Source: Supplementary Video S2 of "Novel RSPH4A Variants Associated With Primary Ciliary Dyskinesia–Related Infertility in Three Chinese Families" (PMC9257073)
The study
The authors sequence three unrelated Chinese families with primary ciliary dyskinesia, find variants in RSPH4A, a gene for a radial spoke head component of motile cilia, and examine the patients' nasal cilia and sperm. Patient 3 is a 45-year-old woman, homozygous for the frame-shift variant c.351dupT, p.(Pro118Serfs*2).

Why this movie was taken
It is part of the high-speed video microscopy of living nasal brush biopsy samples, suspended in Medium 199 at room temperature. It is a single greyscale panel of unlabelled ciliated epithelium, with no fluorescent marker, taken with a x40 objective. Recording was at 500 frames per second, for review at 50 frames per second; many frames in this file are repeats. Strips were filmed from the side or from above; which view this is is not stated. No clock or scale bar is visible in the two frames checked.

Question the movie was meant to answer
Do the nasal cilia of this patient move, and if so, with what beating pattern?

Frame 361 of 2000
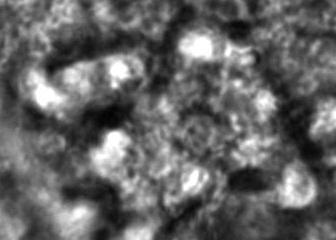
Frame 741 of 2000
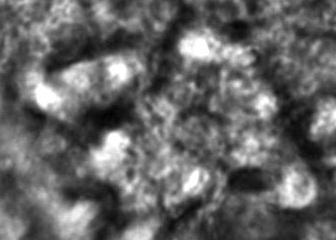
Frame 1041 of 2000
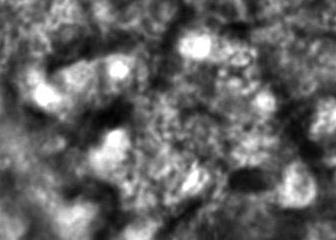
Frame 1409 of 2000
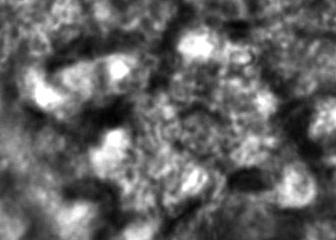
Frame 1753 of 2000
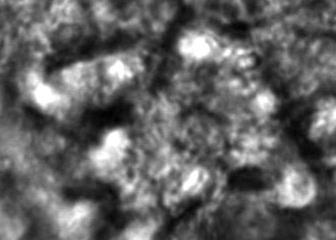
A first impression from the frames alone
Local motion nearly stops and then recovers while adjacent cell faces keep beating. Seen: the kymograph shows large, regular excursions until about frame 850-900, only trembling near 1000-1150, and wider excursions again from about 1300-1400. The bands just below the body on the same line keep oscillating throughout. Known: dynein-driven cilia need continuous ATP, so a tissue-wide energy failure should affect neighbours too. Inference: a few cilia may have paused, changed stroke direction or lost contact with the body, and this was reversible within a few hundred frames. A body drifting out of reach or off the sampled line would look similar, so ciliary pausing is only one option.

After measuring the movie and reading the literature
Bodies rocked by cilia change their swing path
A small body rocked by a patient's nasal cilia swung less than half as far for a few hundred frames and then recovered without stopping, and a second body, in the other patient movie, turned its swing direction and turned back.

What cannot be tested comes first. The cilia under the body are not resolved, height was not recorded, and the control movie has no comparable moving body. Any cause, and any link to RSPH4A, is therefore inference.

The movie shows nasal epithelium, most likely from patient 3. A small dark-rimmed body is rocked by beating cilia. The first reader saw its motion almost stop near frames 1000-1150 and return.

The change is real in this one body, but the sampled line overstated it. Tracked in two dimensions, horizontal swing falls from about 12 px to 5.1 px in frames 981-1280 and returns to 10.9 px. Vertical swing does not grow in compensation, so in-plane swing is truly lost. The body keeps cycling at about 49 frames per cycle through frame 1280, then passes through an irregular stretch. Recovery is incomplete in the flow measure, which falls again after frame 1800.

The loss is local: flow near the body drops to 0.42 of baseline and is unchanged beyond 80 px. That rules against tissue-wide energy failure. The nearest tissue weakens too, partly because the flow measure includes the body itself.

A body in the other patient movie (Video 1) was then tracked. Its horizontal swing nearly vanishes in frames 481-1080 and returns, while its vertical swing continues. Here the axis turns from 133 to 90 degrees and back, with modest change in length. A fixed horizontal line would have called this a stop. Thus 2 of 2 tracked bodies change path reversibly, but only one shows a clear turn.

The body in the main movie lies between slower and faster beating domains. Cancellation between them was tested and failed: the domains had separated earlier without a dip, and phase explained 2-14% of amplitude, no better than shifted controls.

The best remaining account is changed coupling between body and cilia, or changed direction of the few driving strokes; tilt out of the plane is not excluded. Several results argue for ordinariness. In 57 of 242 distant patches amplitude varies as deeply, and 41 of 242 show an equal dip-and-recover; a stricter test leaves 3 of 116 with a ratio of 2 or more.

The source paper shows no time course or moving body in what was read, and its beating figure is a cartoon. The nearest known work tracked beads on single tracheal cilia: free strokes retraced one path, and restraint changed lateral motion to lengthwise motion. What remains new is small: spontaneous, reversible path changes of two carried bodies on patient epithelium.

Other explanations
1. Motion tilted out of the image plane. About 20%, and not excluded: no height data. For: a restrained bead on a tracheal cilium changes from lateral to lengthwise oscillation (PMC6197291). Against: no defocus was seen, a weak test.

2. Cancellation between two unsynchronised cell domains. About 10%. For: the body lies on a border between periods of about 50 and 46 frames; the ring around it was nearly uniform in frames 400-880 (interquartile 48.1-48.8) and spread from 900 (45.5-49.6). Against: also separated in frames 40-400 without a dip; phase difference explains 2-14% of amplitude variance, no better than time-shifted controls.

3. Ordinary amplitude wander in this field. About 5% as sole account, but serious: 57 of 242 far patches have a minimum/maximum as deep as the body patch and 41 of 242 a dip-and-recover ratio as large. By the stricter flow test 3 of 116 far patches reach 2, and the body patches themselves range from 1.37 to 2.44.

4. Ciliary pause. About 3%: the body never stops.

5. Tissue-wide slowing. About 1%: flow at 80-120 px is 0.97 of baseline.

6. Sampling artefact of the one line. About 1% as sole cause: the line exaggerates it, but 2D tracking and flow both show loss.

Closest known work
PMC6197291 (passages opened), nearest: beads on the tips of single demembranated tracheal cilia, tracked in 3D. Free strokes stably retrace the same path; when the bead is optically restrained, lateral amplitude falls and it oscillates lengthwise. Same: a load's path changes while oscillation continues. Different: imposed restraint on one isolated cilium. What is left as new: unprompted, reversible path changes of bodies on living patient epithelium, in 2 of 2 bodies.

PMC3973360 (passages opened): Chlamydomonas flagella slip transiently into an attenuated, faster beat. Different: frequency rises, single flagella.

PMC9940908 (passages opened): local frequency patches in zebrafish nose cilia. Different: no passenger, no such dip in the passages read.

PMC13072258 (passages opened): RSPH4A cilia have reduced average amplitude; no change within a recording in the passages read.

PMC11011699 (passages opened): regions with mucus or debris excluded from analysis.

PMC12517402 (search listing only): bead on a Tetrahymena ciliary tip tracked in 3D.

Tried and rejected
Unconstrained template matching and a first continuity tracker failed; a single-template tracker on Video1 also jumped and was replaced by edge tracking. Two-domain cancellation looked good by map and two-tone fit (variance explained 0.40 to 0.66) but failed its phase test. Drift, defocus, repeated kept frames and tissue-wide slowing were rejected. By the intensity envelope the body was not unusual: 0.66-0.72 against a field median of 0.71. Orbit reversal was considered and dropped.

